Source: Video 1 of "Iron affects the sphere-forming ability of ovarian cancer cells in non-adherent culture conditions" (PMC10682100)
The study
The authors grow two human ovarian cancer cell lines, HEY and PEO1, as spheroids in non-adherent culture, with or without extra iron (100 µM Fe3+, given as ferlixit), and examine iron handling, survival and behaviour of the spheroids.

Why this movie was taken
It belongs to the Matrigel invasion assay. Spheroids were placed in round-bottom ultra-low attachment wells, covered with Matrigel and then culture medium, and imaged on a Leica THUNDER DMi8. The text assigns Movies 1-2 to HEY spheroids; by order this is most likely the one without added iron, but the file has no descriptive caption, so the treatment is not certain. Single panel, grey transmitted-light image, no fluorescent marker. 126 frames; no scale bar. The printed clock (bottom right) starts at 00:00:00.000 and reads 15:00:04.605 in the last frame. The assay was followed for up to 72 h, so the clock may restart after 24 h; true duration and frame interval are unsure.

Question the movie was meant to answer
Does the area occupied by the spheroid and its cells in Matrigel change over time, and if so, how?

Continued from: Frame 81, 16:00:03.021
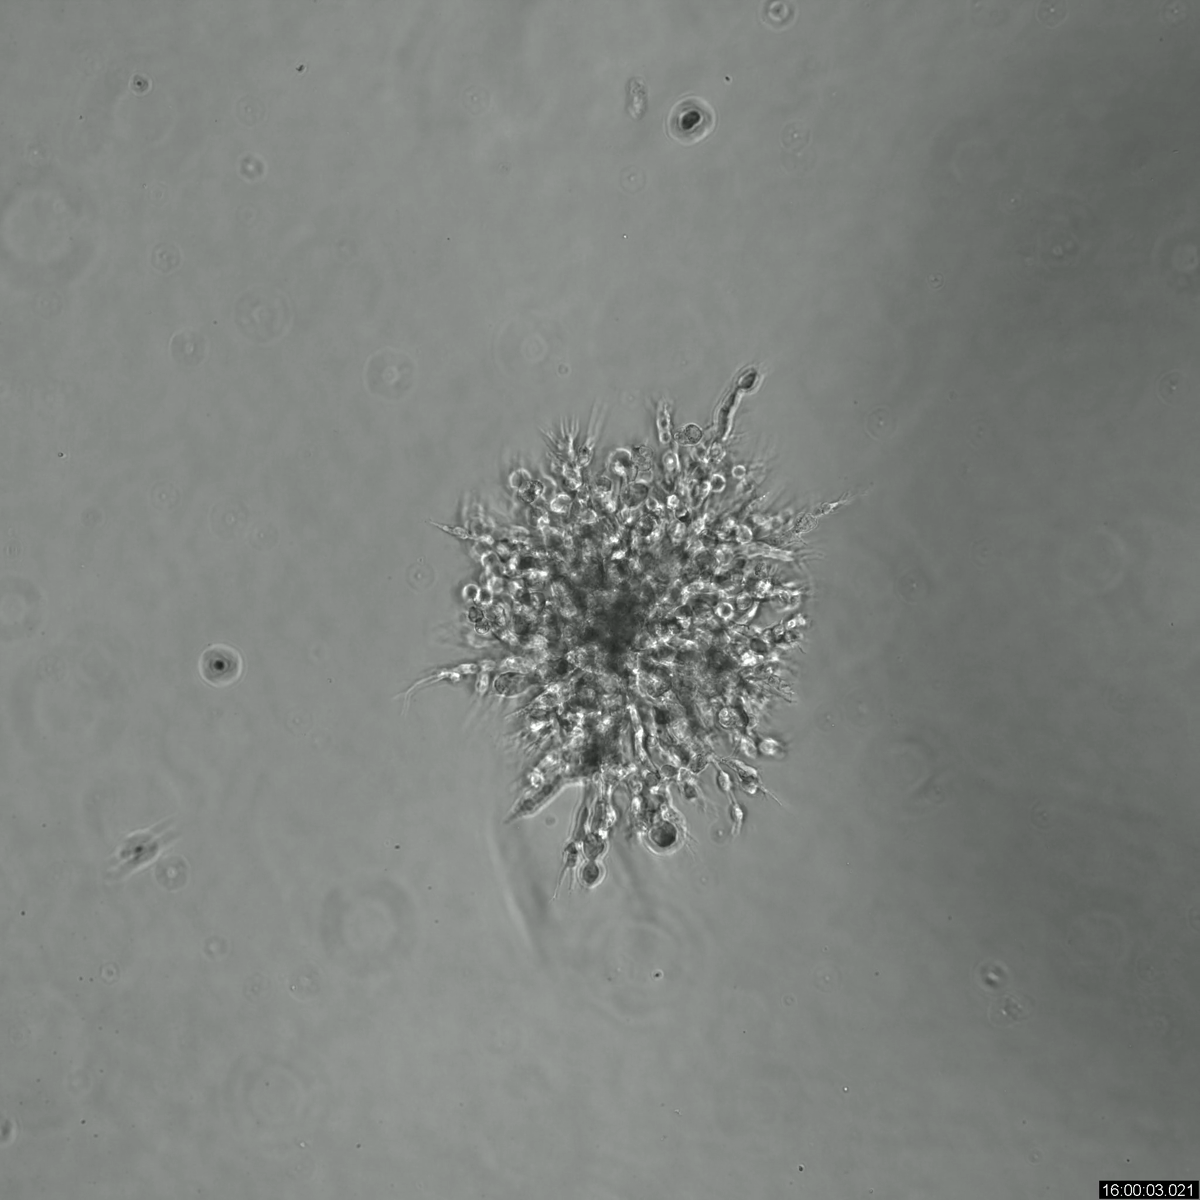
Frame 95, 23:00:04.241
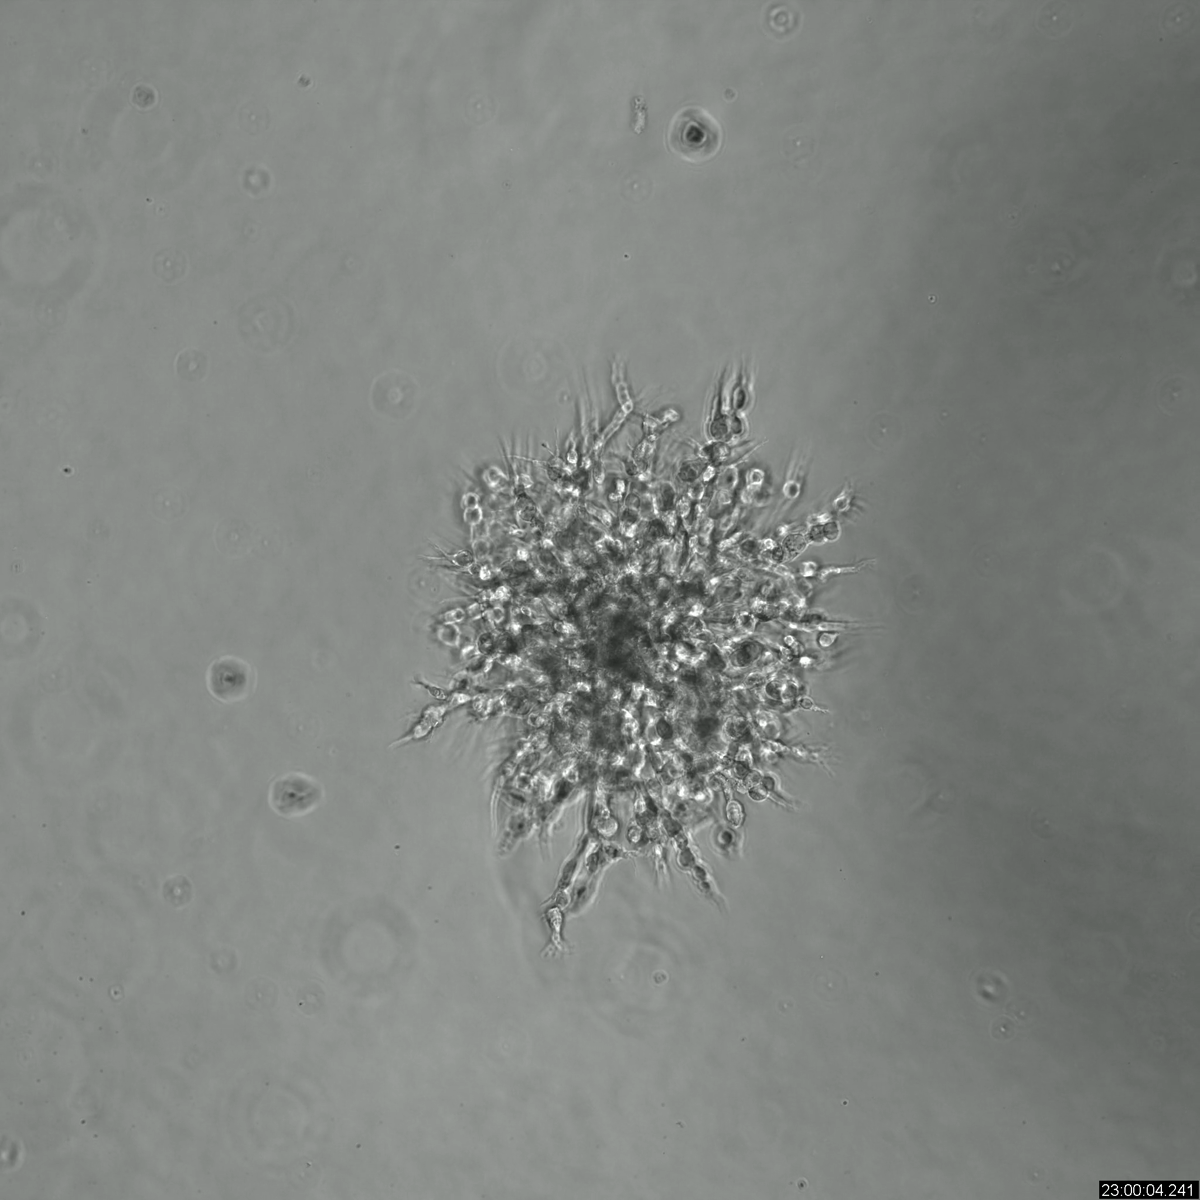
By 47 h, the HEY spheroid is invading through many strands at once, and the lead within a strand passes from one cell to another. Beside the former forked strand, the rounded tip stayed round while the cell alongside it sent out a thin process by 41 h; cell bodies then filed along this new path, which now ends in a splayed foot and makes the strand the longest. The bypassed round cell turned lobed at about 43 h and gave way to smaller cells, and an out-of-focus cell below it formed a second file. The large round cell at the former forked tip also gave way to several smaller cells, by 41 h. Both changes fit mitotic rounding and division, though overlapping cells make cytokinesis uncertain. On the opposite side, the rounded leader did recover, sending out two long protrusions with little gain in reach. New, kinked strands grew nearby after 43 h, probably following weaker paths in the gel.

The body has widened a little more, probably through migration plus proliferation.

The lone elongated cell stretched to about twice its length and edged outward until about 42 h. It then shortened, rounded and crawled back toward the spheroid, fastest after about 45:30. This shows motility, but not sustained outward escape. No strand cell has clearly detached.

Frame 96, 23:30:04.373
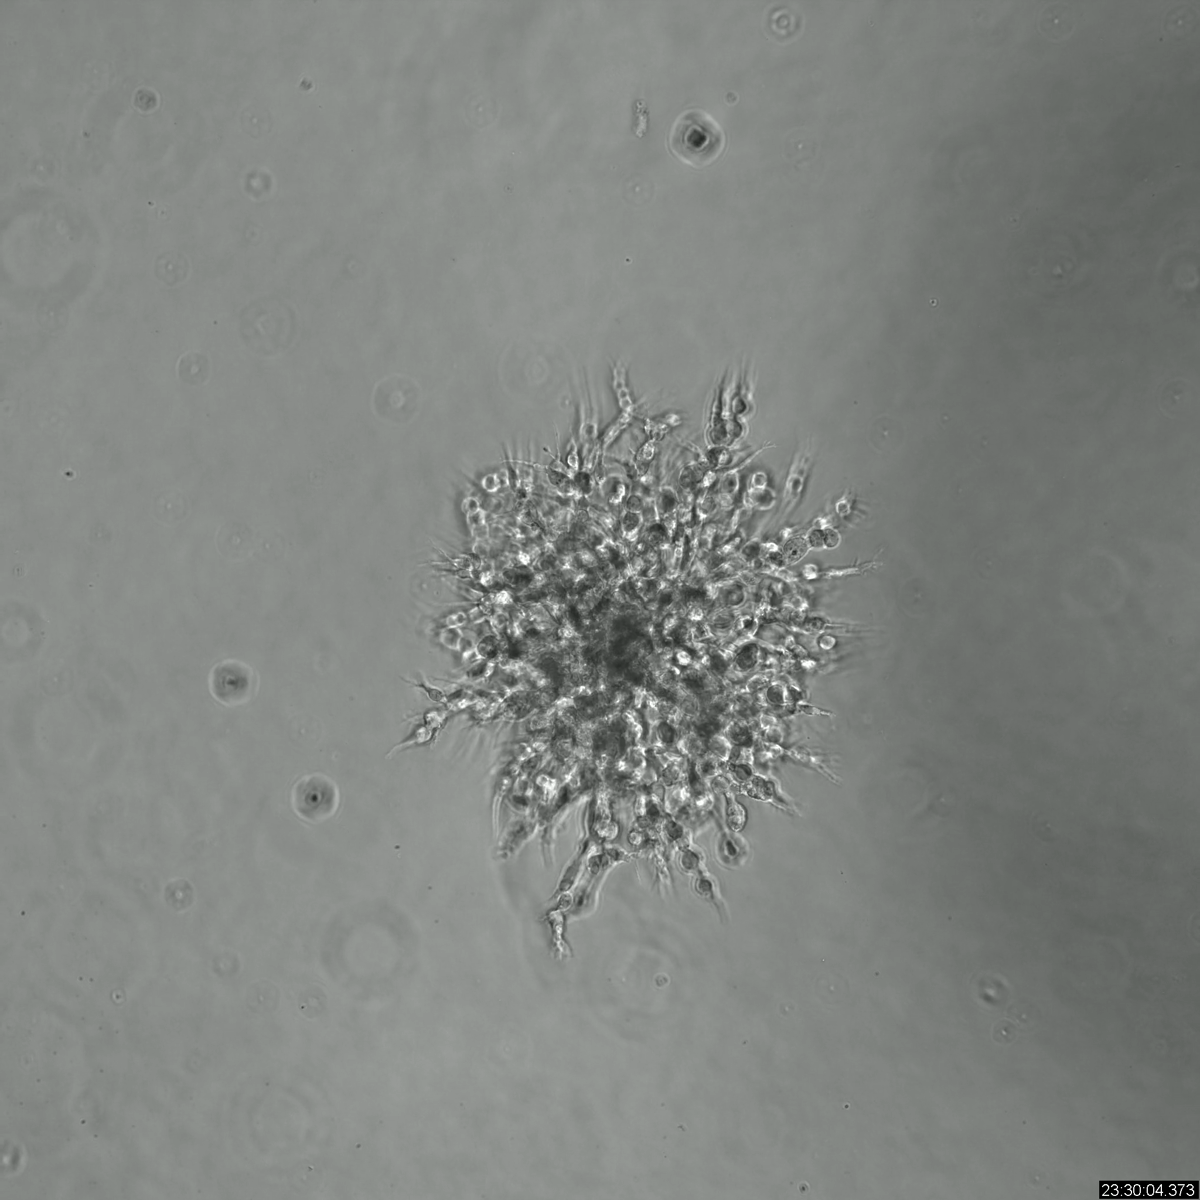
Over this half hour, cells within the HEY spheroid's existing strands shift position, but its overall reach barely changes. A cell body now sits inside one marginal spike that looked thin before, and a neighbouring out-of-focus cell has lengthened outward along its own spike. Both fit cells using a protrusion as a track, though movement between focal planes could mimic the first. The longest strand's splayed foot has narrowed into a compact tip without clearly gaining ground, so its leader is probably remodelling its adhesions. Cells in a nearby strand look rounder and more bead-like, perhaps as they squeeze through the mesh or relax their grip.

The lone cell nearest the spheroid has become rounder and moved toward it by a fraction of its diameter, several times farther than the lone cell beside it. Its own motility is therefore the likelier cause, although gel pulled inward by the spheroid could add a little. No strand cell has clearly detached.

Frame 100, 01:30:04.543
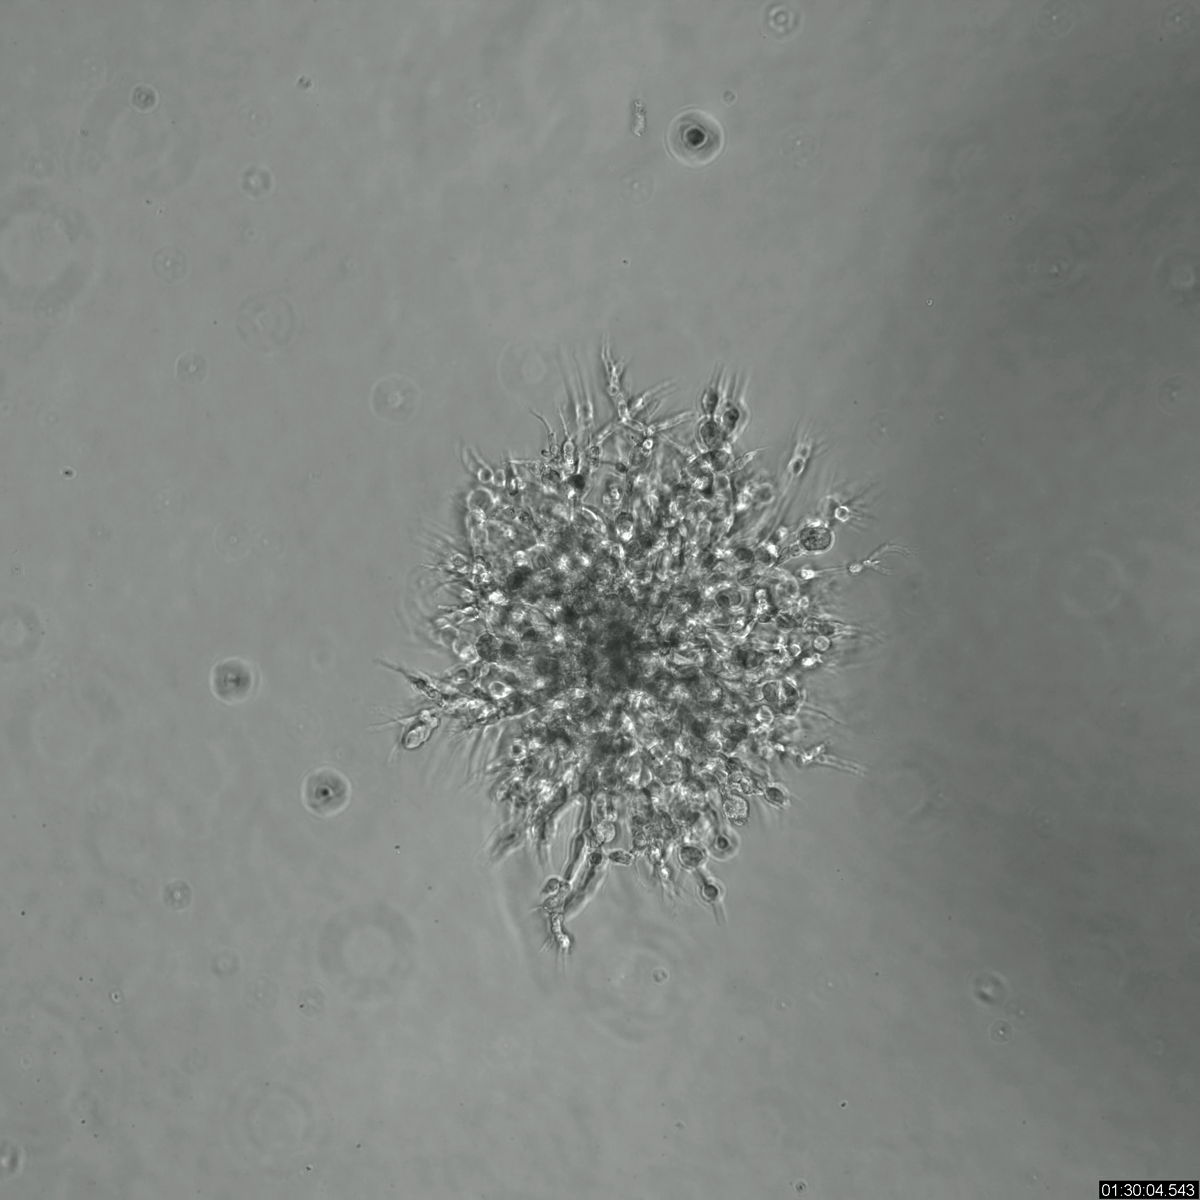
By 49.5 h (the clock has rolled over again), the HEY spheroid's leaders are gaining ground on several flanks, while the longest strand holds its reach. The thin strand beside the beaded one lengthens, and its tip opens into a fan of fine processes ahead of a bright cell body. This looks like actin-rich probing followed by the body moving up. The uppermost strand and the paired strands on the left also reach farther, and a large oval cell body now sits near the end of one of the latter, its once tapered front replaced by fine hairs. The longest strand's tip shows only short spikes, while the cells behind it have separated into two parallel files with gel between them.

In the beaded strand, adjacent round cells became a two-lobed mass by about 48.5 h, then a single large, granular profile. Overlap or tighter packing is likely; fusion or engulfment cannot be established here.

The nearest lone cell keeps creeping toward the spheroid while the next barely moves, so its own motility or local gel traction remains possible.

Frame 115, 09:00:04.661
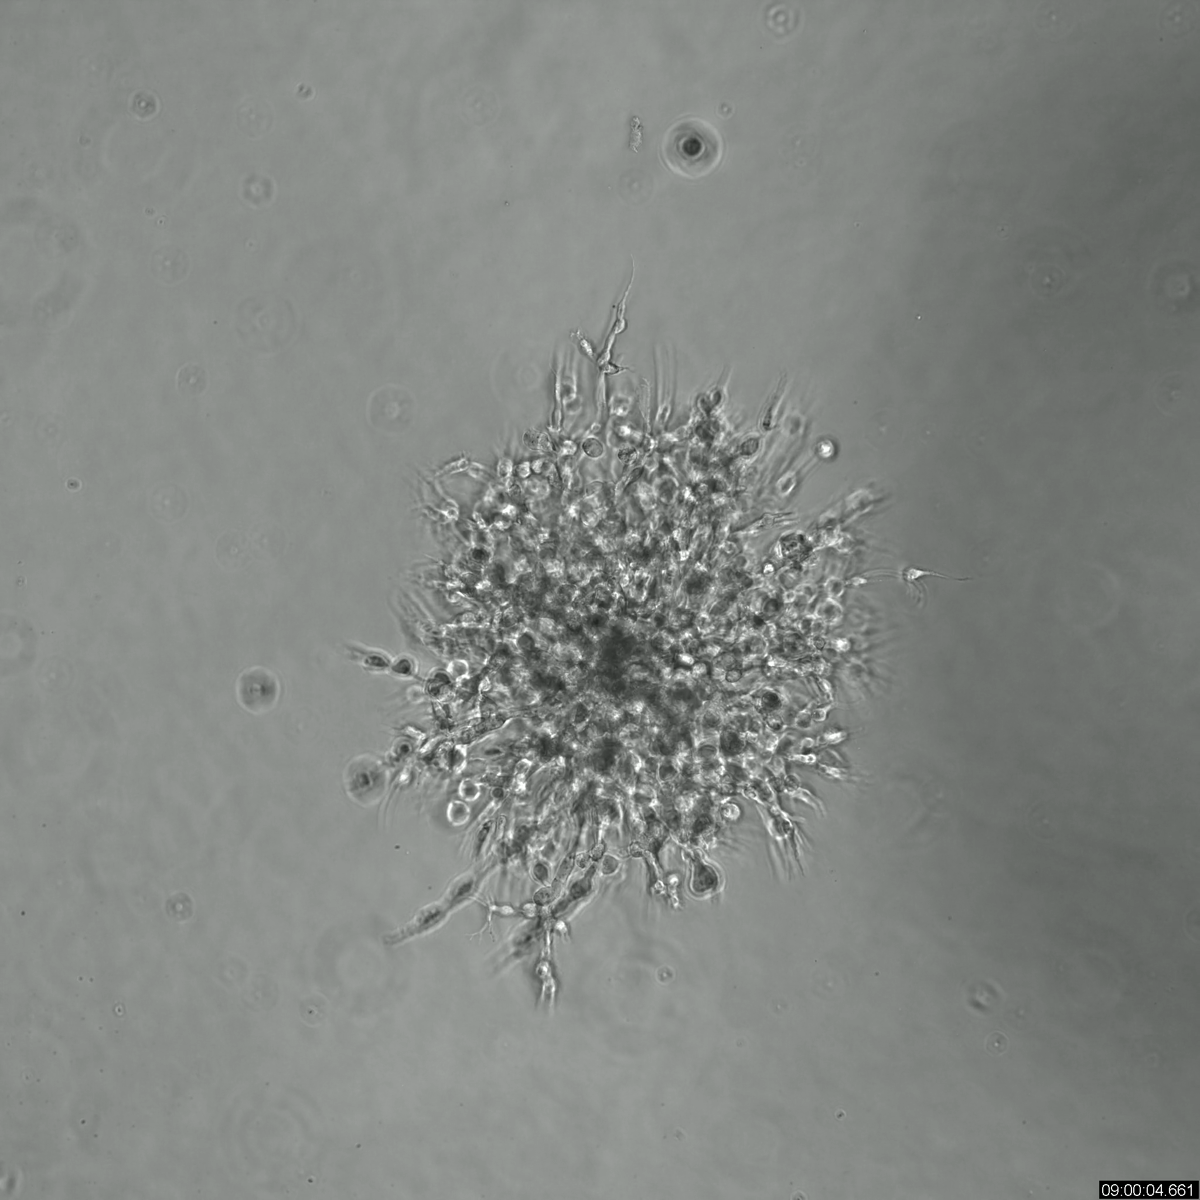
By 57 h, the HEY spheroid is extending its reach by renewing and branching its strands, and one leader has moved off ahead of the rim. The fan-tipped leader had lost its visible stalk by about 50.5 h. It gained ground with gel between it and the rim until about 55 h, then stalled with a thin forward process. A fine thread now spans the gap after a rim cell extended toward it, so this may be a follower reaching out or a tether coming back into focus; complete separation is likely but unproven.

The longest strand's leader zone sent a sideways process into the gel by about 51.5 h, which later ended in splayed tips, while a second arm pushed outward from about 53 h. This probably reflects competing actin-rich fronts or a follower becoming a leader. Beside it, a thick multicellular strand lengthened steadily, while the uppermost strand advanced and forked. Other leaders swell or round up on thin stalks, perhaps through reduced adhesion or before division; no daughters are resolved. The body widened by about a tenth, consistent with migration plus proliferation.

Both lone cells on one side now move steadily inward, the nearer one farther. This graded shift favours gel pulled by the spheroid, though active motility remains possible.

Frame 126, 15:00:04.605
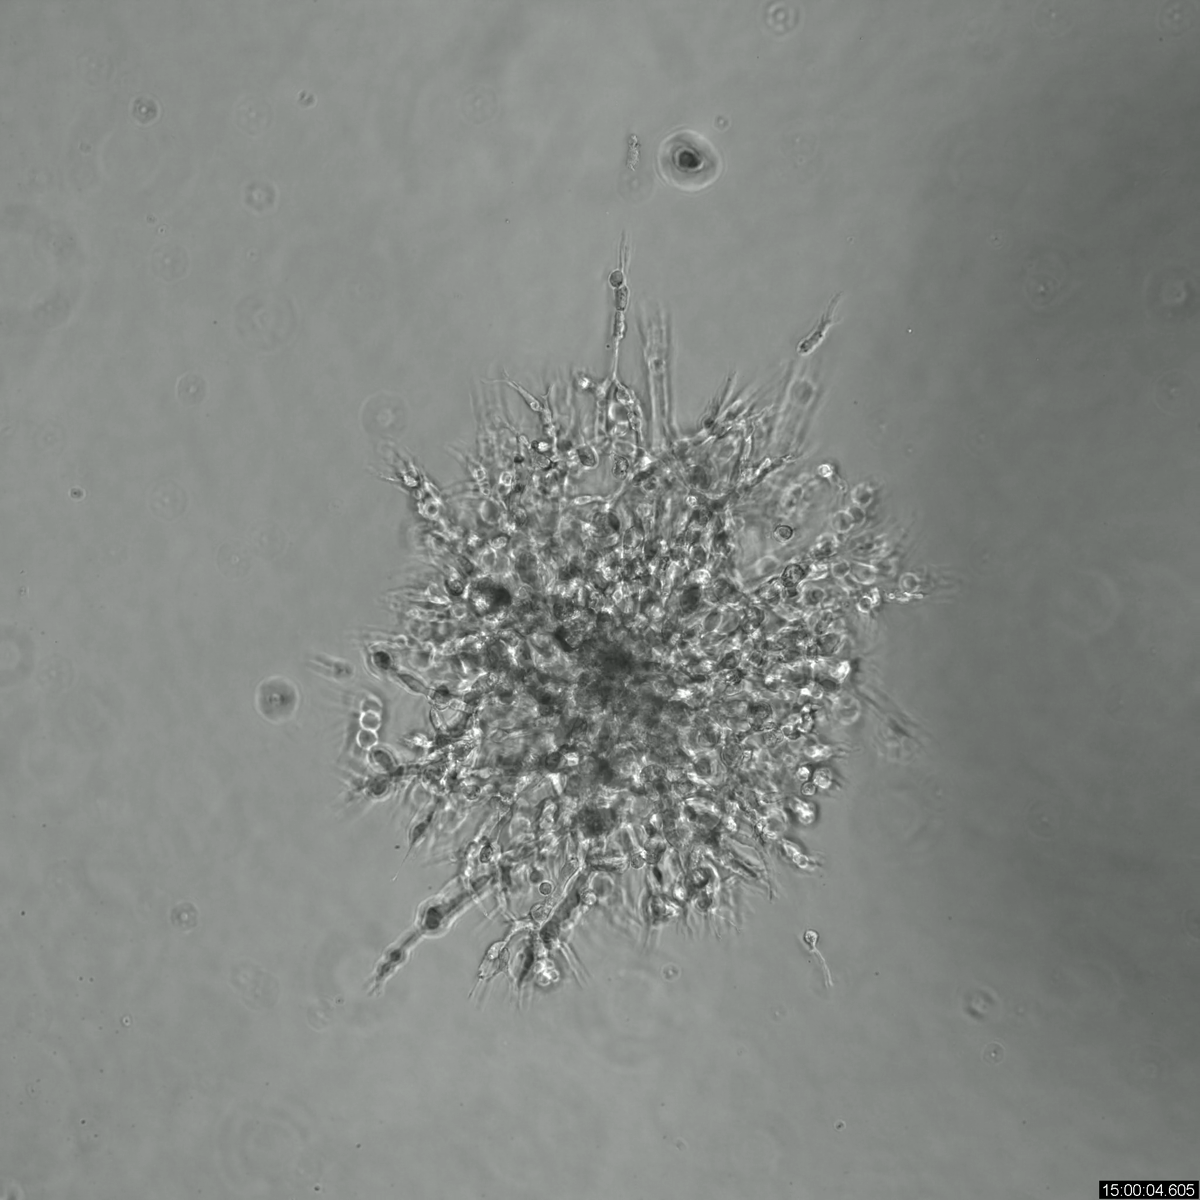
By 63 h, the HEY spheroid pairs collective invasion with single cells leaving its rim. On the lower margin, a cell starts as a spike, slides its body outward by 58 h and has gel behind it by about 58.5-59 h. It then travels several cell diameters outward and rounds up behind a long, thin process. On the upper flank, another small cell leaves the rim at about 57-58 h and moves outward, its fan of processes turning sideways before it elongates again; no stalk joins it in focus. Both probably lost contact with their neighbours, although an out-of-focus tether could remain. The earlier fan-tipped leader instead ends up beside the advancing rim with its process drawn in.

Elsewhere, the uppermost strand lengthens, its fork giving way to one straight file of cells. The longest strand makes no net gain, as its branches gather into a splayed cluster.

The nearer lone cell merged with the rim in projection by about 58.5 h. The farther one kept moving inward. The lone cell above also moved toward the spheroid, but mostly with a downward drift shared by specks in the gel, so it adds little to the case for gel traction.

Across the movie, the occupied area grew about twelvefold through gradual body widening and repeated strand extension and retreat, probably combining migration with proliferation.

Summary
HEY cells invade Matrigel largely as a connected group: protrusions probe the gel, leaders advance, and other cells fill the strands behind them. A few cells also travel alone. This probably relies on integrin adhesion, actin protrusion and actomyosin pulling, none of which is labelled here. Times assume the clock restarted at 24 and 48 h.

For about 8 h the aggregate mainly rearranged and began to send out fine protrusions. The first multicellular strand emerged at about 10:30, and by 24 h most of the margin was spiky. From 24 to 40 h, strands extended, stalled and withdrew while the rim expanded around a dark core. One rounded leader later protruded again; beside another, a neighbouring cell took over the lead. From 40 to 63 h, strands branched, regrouped and reached farther. A single cell left the rim at about 33 h, crawled about a spheroid diameter away, then returned and merged with the rim in projection by about 58.5 h. A fan-tipped leader moved off with no visible stalk from about 50.5 h, and two more cells separated at about 58-59 h. Migration drove the visible strands; proliferation probably added to body growth but was not measured.

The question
Yes, the occupied area increases greatly. The main body's diameter grows about 3.4-fold between 0 and 63 h, and the projected area, strands included, about twelvefold. The diameter gains about 9% by 8 h and is about 1.7 times its starting value at 24 h, 2.5 times at 40 h and 3.2 times at 57 h. Growth combines broad widening of the rim with intermittent strand extension; single cells add little area.

The movie answers the direction, mode and relative size of the change. Absolute size is unknown because there is no scale bar, cells lie in several planes, and migration is not separated from proliferation. One spheroid of uncertain treatment cannot show an effect of iron. The spheroid in the paper's Video 2 spreads much less, but assigning that difference to iron needs the treatment labels and replicates.

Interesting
1. The spheroid probably pulls the gel inward. After a shared downward drift is removed, specks on all four sides converge on it between 48 and 63 h, and the long-lived lone cell to its left moves in farther than more distant specks. Weaker convergence is measurable from 24 to 48 h, and none was detected before. Spheroids of some cell types contract collagen gels in this way (PMC7192581). Confidence: moderate to high for inward displacement, moderate for cell traction as its cause. Test with embedded beads and myosin inhibition.

2. The lead in a strand can change hands. A rounded tip was bypassed by its neighbour and later gave way to smaller cells, whereas another rounded leader protruded again. This could couple division to leader replacement, or reflect adhesion loss and recovery. Confidence: high for the change of leader, low to moderate for division. Test with a nuclear and cell-cycle reporter, plus blocked proliferation.

3. Several cells move alone, and separations become more frequent after about 50 h, yet at least one lone cell came back. This could mark a partial switch from collective to single-cell migration, or simply a larger rim with more chances to shed cells. Confidence: moderate to high for separation, low for a switch. Test with sparse membrane labelling, three-dimensional imaging and a cell-cell adhesion reporter, comparing iron-treated with untreated spheroids.

